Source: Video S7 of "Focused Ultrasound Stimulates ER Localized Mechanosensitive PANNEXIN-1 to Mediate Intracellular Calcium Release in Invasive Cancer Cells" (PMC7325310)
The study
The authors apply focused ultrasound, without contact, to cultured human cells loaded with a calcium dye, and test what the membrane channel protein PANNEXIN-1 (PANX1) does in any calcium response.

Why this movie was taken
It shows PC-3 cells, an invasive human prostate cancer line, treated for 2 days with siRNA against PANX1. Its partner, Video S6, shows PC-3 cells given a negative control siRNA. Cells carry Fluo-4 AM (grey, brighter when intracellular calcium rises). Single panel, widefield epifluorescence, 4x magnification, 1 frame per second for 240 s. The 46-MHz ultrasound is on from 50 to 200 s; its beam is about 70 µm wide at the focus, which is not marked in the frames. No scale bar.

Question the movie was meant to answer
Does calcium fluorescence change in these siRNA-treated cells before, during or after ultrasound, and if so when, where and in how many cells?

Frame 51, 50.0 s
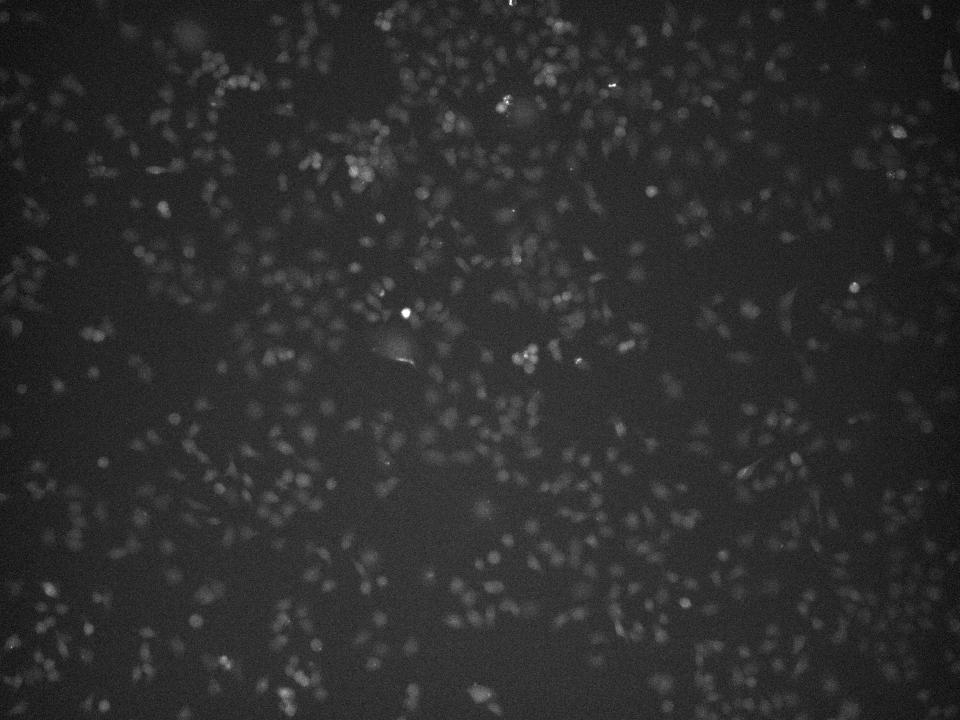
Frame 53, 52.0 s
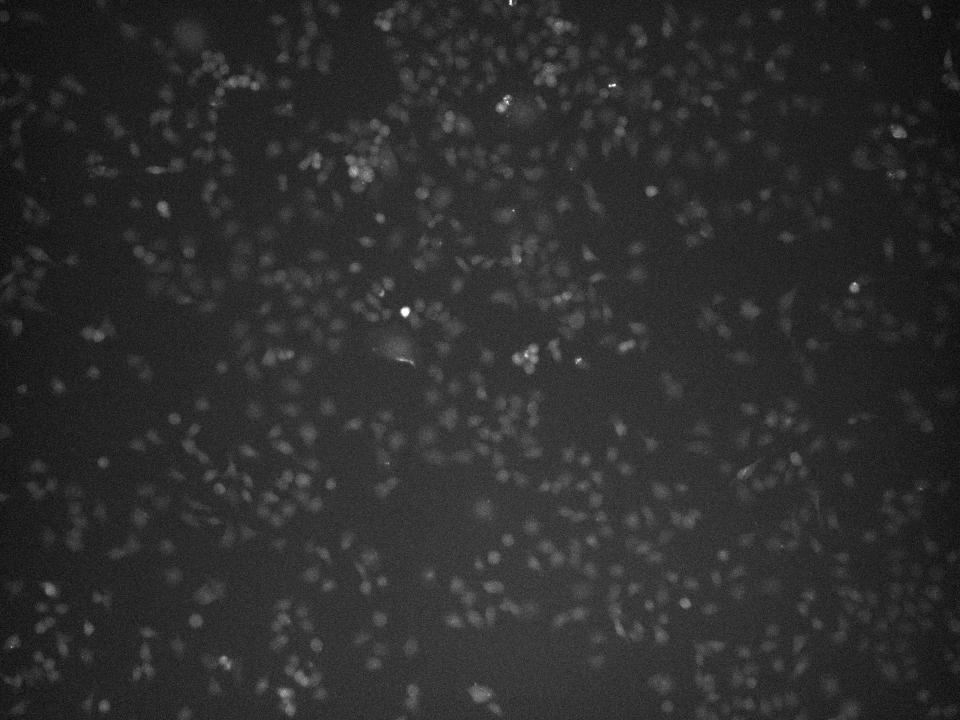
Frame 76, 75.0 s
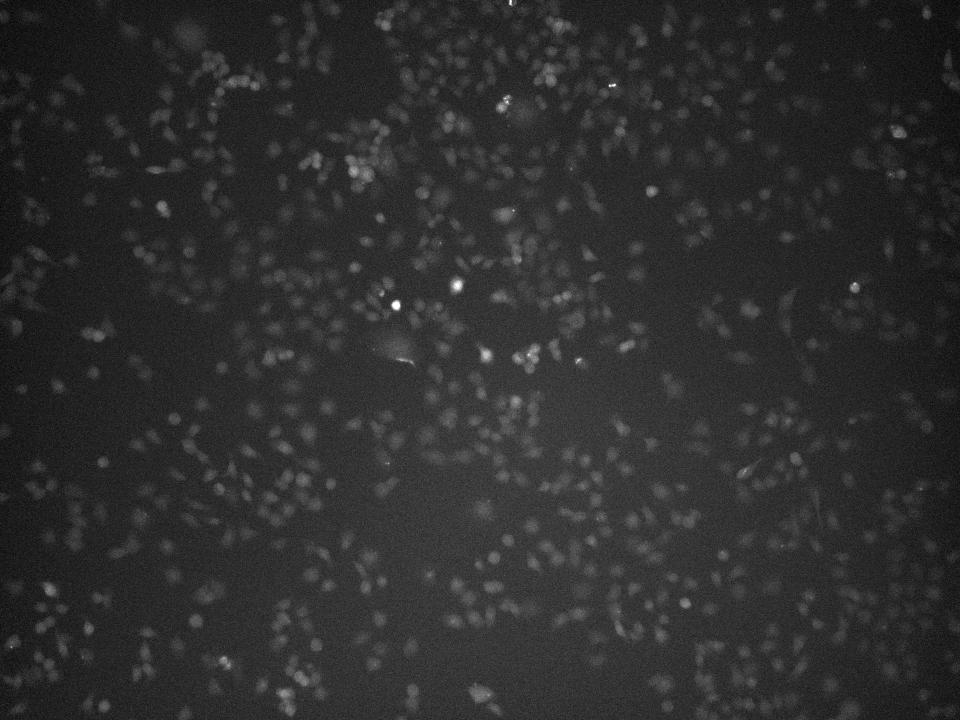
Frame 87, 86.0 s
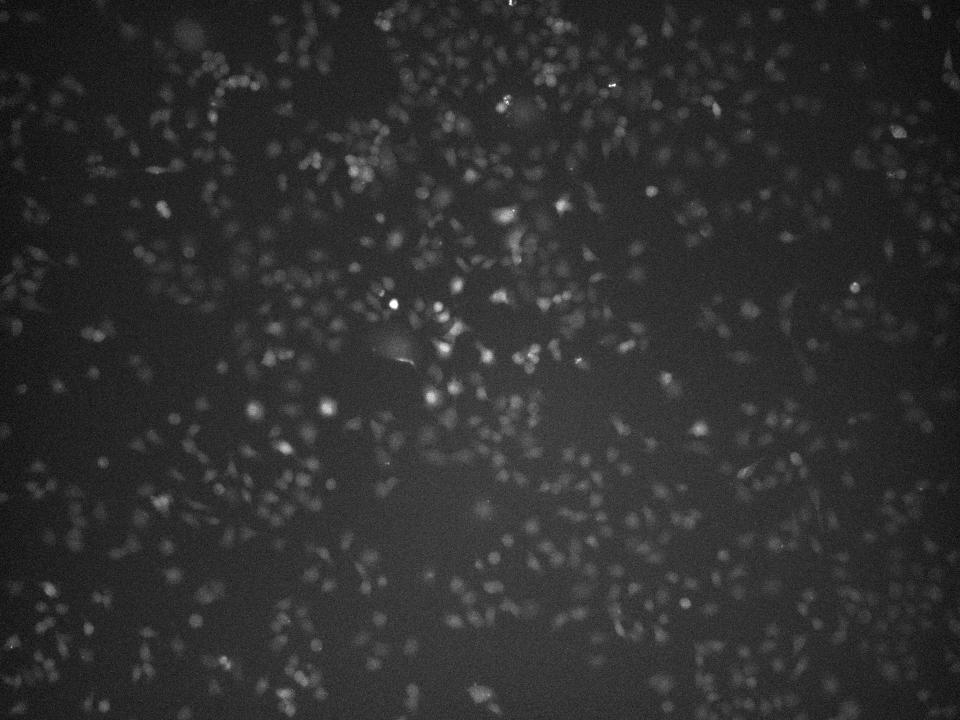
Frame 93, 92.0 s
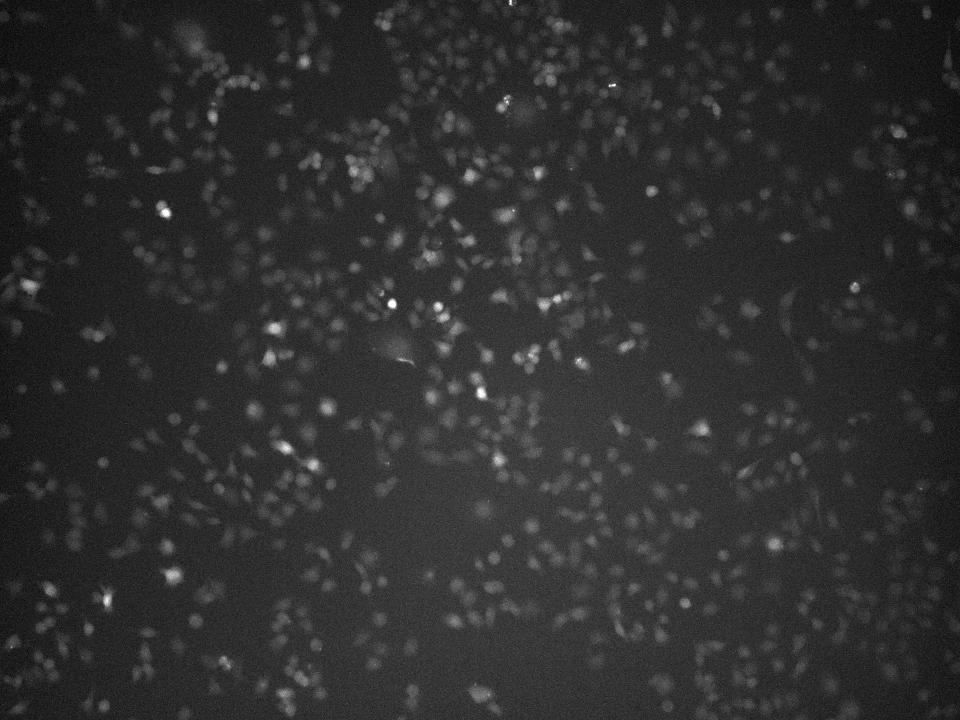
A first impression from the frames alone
PANX1 siRNA goes with fewer, later responders whose single-cell amplitude is preserved. The summary gives 27 to 30% responders here versus over 90% in S6, and a later median rise, but a similar peak factor (about 3.4 to 3.6 times baseline). Preserved amplitude with reduced recruitment suggests PANX1 affects whether and when a cell crosses threshold, for example through messenger supply, more than how much calcium it can release. It would fit poorly with depletion having emptied or overfilled ER stores, although Fluo-4 may compress peaks. It is one dish against one.

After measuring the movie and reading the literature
PANX1 loss: fewer, later responders; peak comparison clipped
In the one dish with PANX1 silenced, 185 of 716 prostate cancer cells answer ultrasound, late and mostly once, against 767 of 869 in the control dish, but the claim that each answering cell's calcium peak is as large cannot be tested against that control because over 80% of its peaks hit the brightness ceiling.

The test that matters most failed: whether each responding cell's calcium peak is preserved cannot be read against the control movie, because that control is clipped. There is also one dish per condition.

PC-3 prostate cancer cells normally answer focused ultrasound with repeated calcium release well outside the beam. The first reader proposed that silencing PANX1 makes fewer cells answer, and later, while each answer stays full-sized.

Fewer and later holds. With PANX1 silenced 185 of 716 cells responded, against 767 of 869 in the control siRNA dish; a looser rule used by the authors gives 47% v 92%. The median rise came at 108 s rather than 70 s. Repeats nearly vanished: within 70 s of the first peak, 5 of 135 silenced cells fired again, against 399 of 761 controls. The paper reports these effects, with three replicates for response index.

Full-sized does not hold as stated. Medians look alike, 2.97 and 3.18, but 82% of control responders touch the 8-bit ceiling against 12%, and control cells start brighter, so their measurable rise is capped lower. Among cells of equal baseline the silenced dish reaches 0.72 of its control, 0.96 of an untreated dish and 1.35 of a scrambled-peptide dish. Controls differ this much among themselves, so amplitude may be kept or reduced. The paper's example cells are mostly lower after silencing.

What remains in the silenced dish is a two-group response: 151 cells above 2 and only 34 between 0.5 and 2. It is not strictly all-or-none, since 93 further cells show small rises of 0.2-0.5, which neighbour light does not explain, and later responders peak lower. Responders cluster, 36.5% of nearby cells against 26.2% when shuffled within radius and brightness.

The cause is untested here. The authors' drop in ATP release and the abolition by apyrase and purinergic blockers favour weaker messenger supply, but their model of direct ER release predicts the same pattern, and weak ultrasound also recruits few cells. A simple mosaic of silenced and unsilenced cells fits poorly because the responders are late and rarely repeat. Stores in the 531 non-responders are unknown, so the reader's argument about stores does not follow.

One figure point deserves a check: the Fig. 4A scatter labelled si-PANX1 carries false responses before 10 s and at 158 s that match flicker in the control movie, not the silenced one.

The decisive test is replicate dishes at equal dye load below the ceiling, with PANX1 protein measured and ATP, then ionomycin, added.

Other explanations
1. PANX1 loss also lowers single-cell release (about 35%). For: S7/S6 0.72 after matching, censored 3.14 v 5.00; Fig. 4C si-PANX1 traces mostly peak at 2-3 v 3-5; the peptide movie is lower than its control. Against: S7 is within 4-7% of untreated S1 and above scrambled S3; controls differ among themselves by 1.3-fold or more.
2. Dish difference in ultrasound coupling, focus or cell state (about 25% as main cause of the S7/S6 recruitment gap). For: one dish each; scrambled control recruits only 61%; weak drive looks similar. Against: paper's n=3 CRI about 16 v 3, p=0.0044.
3. Mosaic transfection as sole cause (about 15%). For: two groups of cells, near-normal size in responders. Against: responders are late and only 5/135 repeat, unlike controls; transcript falls about 85%. Mosaic plus weaker ATP relay remains possible.
4. Dye load hides responders (under 5%). Against: S1 has similar F0 (27.9 v 26.5) and 91% respond; dim S7 cells respond as often as bright ones (20-34% v 15-24%).
5. Emptied or overfilled stores: untested. Large releases in 185 cells say nothing about the other 531.

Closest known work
Nearest: PMC7325310 (source; opened): same dish; fewer, delayed, less oscillatory responses and lower ATP release. Left as new: only the unresolved amplitude question, and here the clipping that prevents answering it.
PMC5545605 (opened, passages): same group, 38 MHz; lower drive recruits fewer bladder cancer cells, single transients most common; no PANX1 and no amplitude distribution in passages read.
PMC4149561 (opened, one passage; abstract in search): PANX1 in urothelial ATP release and intercellular signalling; no matching amplitude v recruitment result in what I read.
PMC4385995 (opened, passages): lymphatic endothelium, stronger shear raises peak calcium, a graded counter-example; no PANX1.
PMC6834637 (opened, one passage): urothelial ATP responses largely from stores; abstract gives 74-92% responders; no PANX1 silencing.
Searches in checks found no paper stating preserved amplitude with reduced recruitment after PANX1 silencing under ultrasound; titles and abstracts only.

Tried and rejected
Frame shift, duplicated frames: none. Background jump near 48-50 s in S7 and flicker in S6: handled by local background; both create false early responders in raw traces. Authors' 3.5-noise rule: 46.6% in S7 even after subtraction, so recruitment depends on the rule; 0.5 dF/F used because false positives are at most 0.2%. Maximum over repeated spikes favouring controls: first peaks only, same result. Kaplan-Meier correction of S6: not used as clipping depends on baseline. Unequal time left after late onset: equal 70 s window still gives 5/135. Light spill from strong neighbours as the source of small S7 rises: not supported (median correlation 0.09 v 0.10 random; 18% v 13% within 20 px). Local density: weak, rho -0.13. Strict all-or-none: not kept. Not run because impossible from the movies: PANX1 protein, ATP, ionomycin, replicates.

